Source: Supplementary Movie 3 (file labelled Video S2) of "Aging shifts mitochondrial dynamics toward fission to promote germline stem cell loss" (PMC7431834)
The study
The authors compare mitochondria in germline stem cells (GSCs) of young and old adult females, and alter regulators of mitochondrial fusion (Marf) and fission (Drp1) to test their role in GSCs.

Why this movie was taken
It is an example of the live data used to track mitochondria over time points 1-4, here in a GSC from a 1-week-old nos>mito-gfp female. Grey: mitochondria, labelled by Mito-GFP expressed in the germline. Red: cap cells, the niche cells that GSCs touch, from Hoechst-stained nuclei; other Hoechst signal was removed. Single panel, 3D rendering of lattice light-sheet stacks (100 z-sections each). Four frames, about 2.5 s apart by the printed clock (0 to 7.4 s). Scale bar 1 µm.

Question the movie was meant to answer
Do individual mitochondria in a young GSC change shape, position or connections with one another over a few seconds, and how?

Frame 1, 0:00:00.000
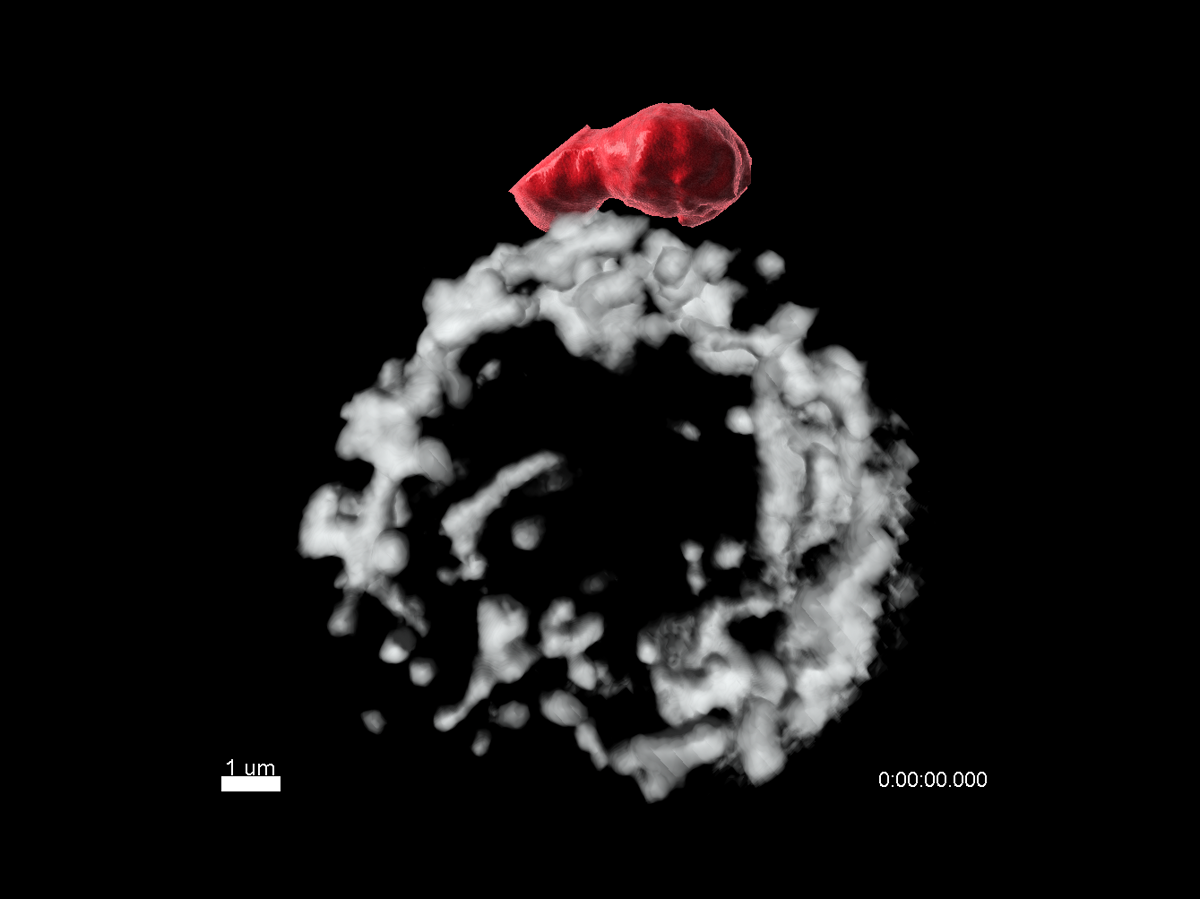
The female germline stem cell sits at the tip of the germarium, anchored to cap cells that, as known from other work, hold it through E-cadherin junctions and supply the BMP signal that keeps it a stem cell. Its mitochondria make ATP and metabolic intermediates, and their form reflects a balance: Marf joins outer membranes, Drp1 constricts and divides them, and motors or cytoplasmic movement bring partners together. This movie asks whether that balance can be seen working within seconds in a young cell.

At time zero the Mito-GFP-labelled mitochondria form a shell about 10 µm across around a largely empty interior, most likely the large nucleus, whose Hoechst signal was removed. They crowd beneath the cap-cell nuclei and along one flank, where they look continuous, though close packing below the resolution limit could mimic fusion. Elsewhere the population is mixed: isolated spheres, short rods, a tubule over 2 µm long beside the nuclear space, and, on the side away from the niche, a thick body drawn into a thin tail and a lobed neighbour almost touching it. Such narrow necks and near-contacts are places where division or joining could occur, but one time point cannot show which, if either, is under way.

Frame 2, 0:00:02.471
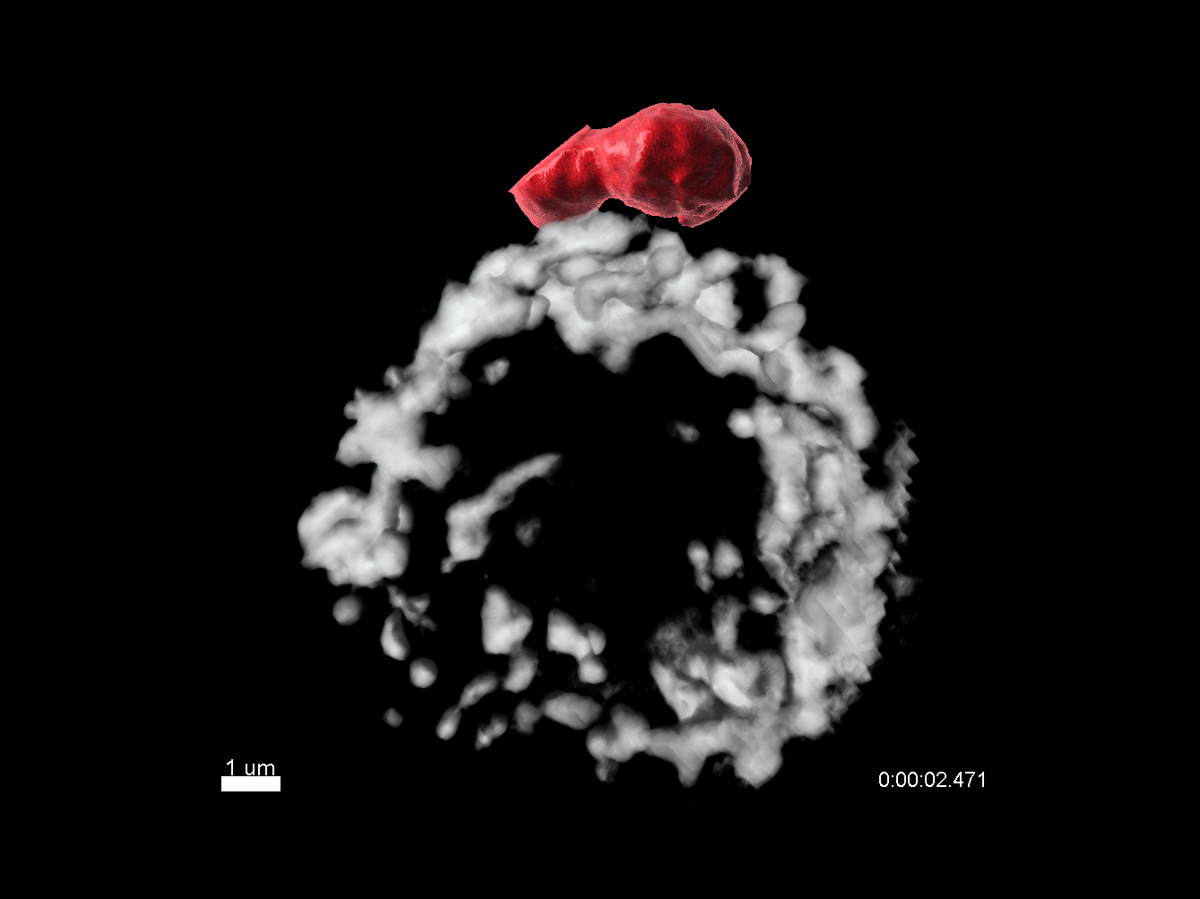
The germline stem cell's mitochondria are remodelling within 2.5 s, with separations and joinings at different places. Away from the niche, the thick body has parted from its tail, which fits Drp1-driven division at a neck already narrow at time zero. The tail has pinched into two beads that a thin neck still links, and the lower part of the body now hangs as a lump from a faint neck. The lobed neighbour has become more compact and its near-contact with the body has opened into a clear gap. A strand bridging toward the crowded flank has also broken into pieces.

At the far pole, a short rod that touched an oval body has left it and appears to merge with a tubule on its other side, a change of partner. Near the cap cells, where a lone sphere lay, an arched mitochondrion now joins the network at its base, with only a faint link at its crown. Marf-dependent fusion is possible, but so is close apposition.

The tubule beside the nuclear space keeps its place, arguing against whole-cell drift. The sphere next to it has shrunk and dimmed, probably by slipping partly out of the rendered depth; such slips, or necks too faint to render, could mimic division elsewhere.

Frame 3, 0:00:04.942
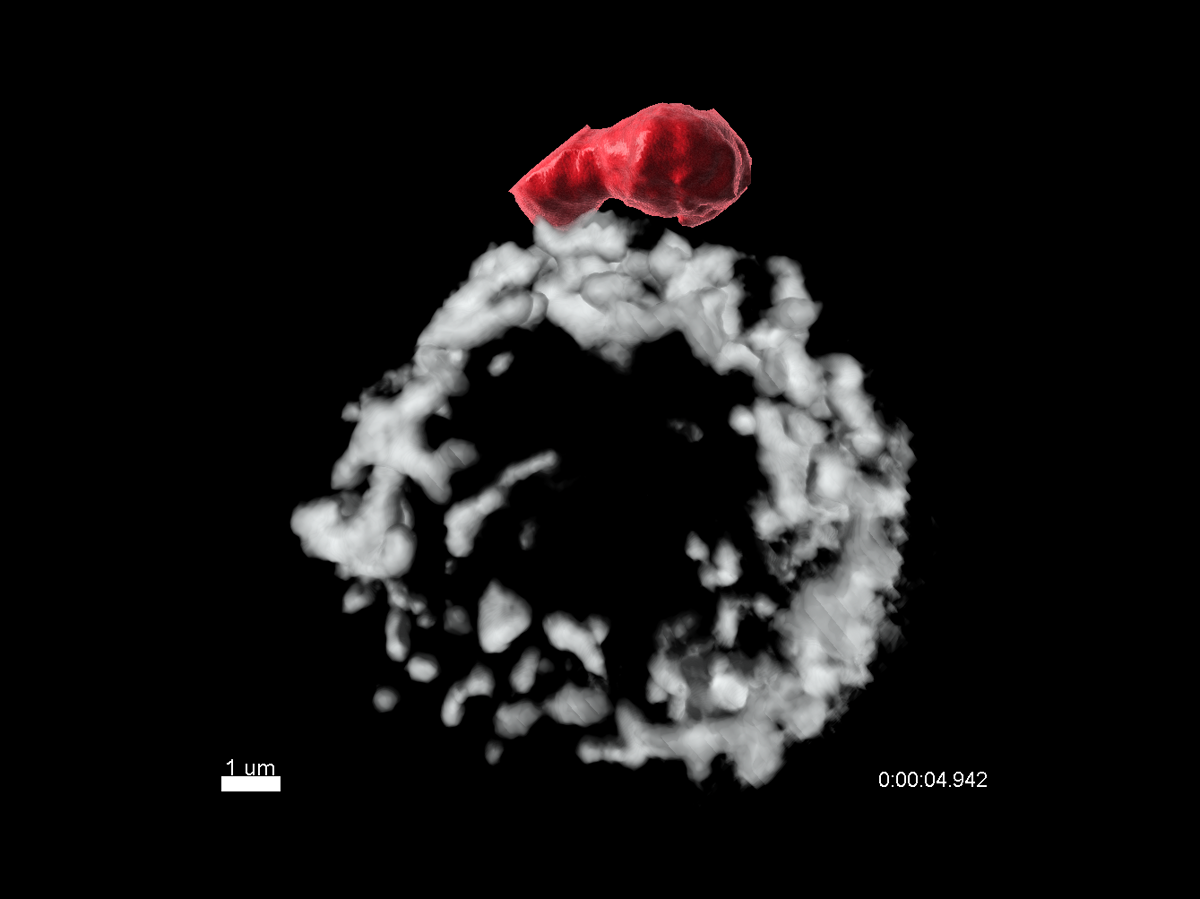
The germline stem cell's mitochondria keep exchanging partners, with little sign of a net shift toward fusion or fission. Beside the crowded flank, a two-lobed mitochondrion appears to give up its lower lobe to its neighbour: the pair now forms a U, while the upper lobe keeps only a thin link. Just below, a rod is pulling away from the mass beneath it, and a faint bridge to a small sphere has reappeared where the strand had broken. Such swaps would let mitochondria mix contents, although brief contact without membrane fusion could look the same.

Away from the niche, the lump has now come free of the compact body, which strengthens the case for division. The two beads have become one curved rod as the neck between them filled in, so that constriction has not led to division here. Near the cap cells, the arch has opened at its crown, so its faint link there was short-lived or only apposition.

The tubule beside the nuclear space stays in place, but its waist has thinned and lost about two fifths of its brightness, enough to look nearly severed. A small body has appeared beside the compact body with no visible parent, so it probably moved in from another depth, a reminder that not every change of outline is fusion or fission.

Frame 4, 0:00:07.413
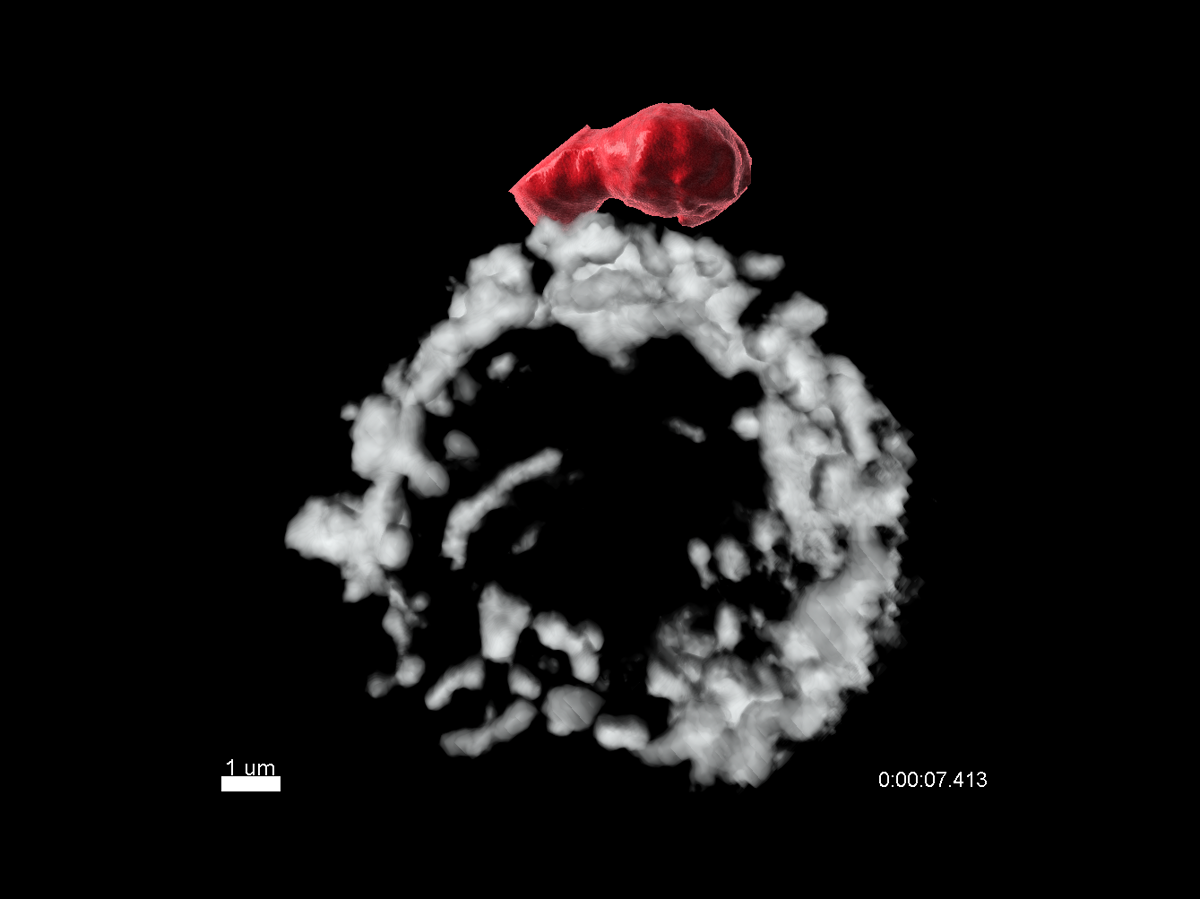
The young stem cell's mitochondria are still joining and separating in different places, and some apparent partnerships last only seconds. Along the flank opposite the crowded one, two spheres and a rod that were separate are now strung together by thin bridges, while a side arm of the nearby network has become a detached sphere. At the far pole, two touching bodies have parted, one lengthening from under 1 µm into a rod nearly 2 µm long, perhaps by joining a small sphere. The rod that joined the far-pole tubule has become plumper but is still linked to it.

The U beside the crowded flank has come apart and its lower lobe is back with its original partner, so the lobe exchange I suggested was probably transient fusion or mere contact. The compact body and its lobed neighbour have closed their gap to a near-contact again, so they may be meeting repeatedly. The tubule beside the nuclear space has regained brightness at its waist, so thinning there did not lead to division. Near the cap cells, an isolated piece lies close to where the lone sphere sat at time zero, probably part of the opened arch.

Marf and Drp1 could together produce this turnover, but links seen only in this last frame cannot be tested for persistence, and Mito-GFP outlines alone do not prove that membranes fused or divided.

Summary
The germline stem cell is thought to balance Marf-driven joining of mitochondria against Drp1-driven division, while transport and cytoplasmic movement bring partners together. The cell sits against cap cells of its niche, and its mitochondria form a shell around a probable nuclear space. That shell stays dense near the cap cells and along one flank, and is most broken up away from the niche on the other side, throughout the movie.

Between 0 and 2.5 s, a tailed body away from the niche parts from its tail, which pinches into two linked beads, and a far-pole rod leaves one neighbour and joins a tubule. An arch appears near the cap cells. By 4.9 s a lump has come free of the body, the beads have filled in to one curved rod, and the arch has opened. By 7.4 s thin bridges link mitochondria along the sparser flank, and a lobe lent to a neighbour at 4.9 s is back with its first partner. The tubule beside the nuclear space persists throughout. The number of distinct objects (16 to 18) and the area they cover (39 to 41 µm²) hardly change, so there is no visible net shift toward joining or separation.

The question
Partly answered. Individual mitochondria do appear to change shape, position and connections within seconds. The clearest separation is the tail, joined to the body at 0 s and apart by 2.5 s; the lump follows by 4.9 s, and only a faint haze lies between the pieces at 7.4 s. The best candidate joining is the far-pole rod, which leaves an oval body and stays linked to the tubule from 2.5 to 7.4 s, although it lay close to that tubule at the start. The curved rod is weaker evidence, because its beads were one tail at 0 s and stayed linked by a neck. The crown of the arch (2.5 s) and the U (4.9 s) show that some links are brief. The whole image shifts by no more than about 0.05 µm, so drift does not explain these changes.

The movie cannot settle whether membranes fused or divided. Sampling is coarse, identities are inferred, crowded regions are unresolved, thin necks can be too faint to render, and mitochondria can slip out of the rendered depth. A body seen only at 4.9 s, and a sphere beside the tubule that shrinks, probably show such slips: in the ten-point companion movie of what looks like the same cell, that sphere persists. One cell gives no rates.

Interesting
1. Mitochondria look more connected near the cap cells than at the opposite pole in all four frames. However, the crowded flank is at least as dense, even away from the niche, so the asymmetry may be one side against the other, or simply crowding and viewing angle, rather than niche-linked polarity. Confidence in the pattern is moderate, in its cause low. Segmenting many stem cells with membrane and fusome markers, then disturbing niche adhesion or microtubules, would test it.

2. The tubule beside the nuclear space stays put while peripheral mitochondria rearrange. Its waist loses about two fifths of its brightness between 2.5 and 4.9 s and recovers by 7.4 s. In the companion movie it is still there at 22 s. It might be tethered to the nuclear envelope or ER, with constriction that does not end in division. Confidence is moderate to high for persistence, and moderate for the dip but low for its cause. Imaging it with ER, nuclear-envelope and Drp1 markers would help.

3. The short-lived U, whose lobe returned to its first partner, suggests brief contact, possibly "kiss-and-run" fusion that exchanges matrix contents. In HeLa cells, fusion soon followed by fission was common when sampled every 15 to 20 s (PMC3359327); the U here came and went within about 5 s. Confidence is low, since touching would look the same. Photoactivating matrix GFP in one mitochondrion and watching for transfer, with and without Marf, would test this, ideally with faster imaging.

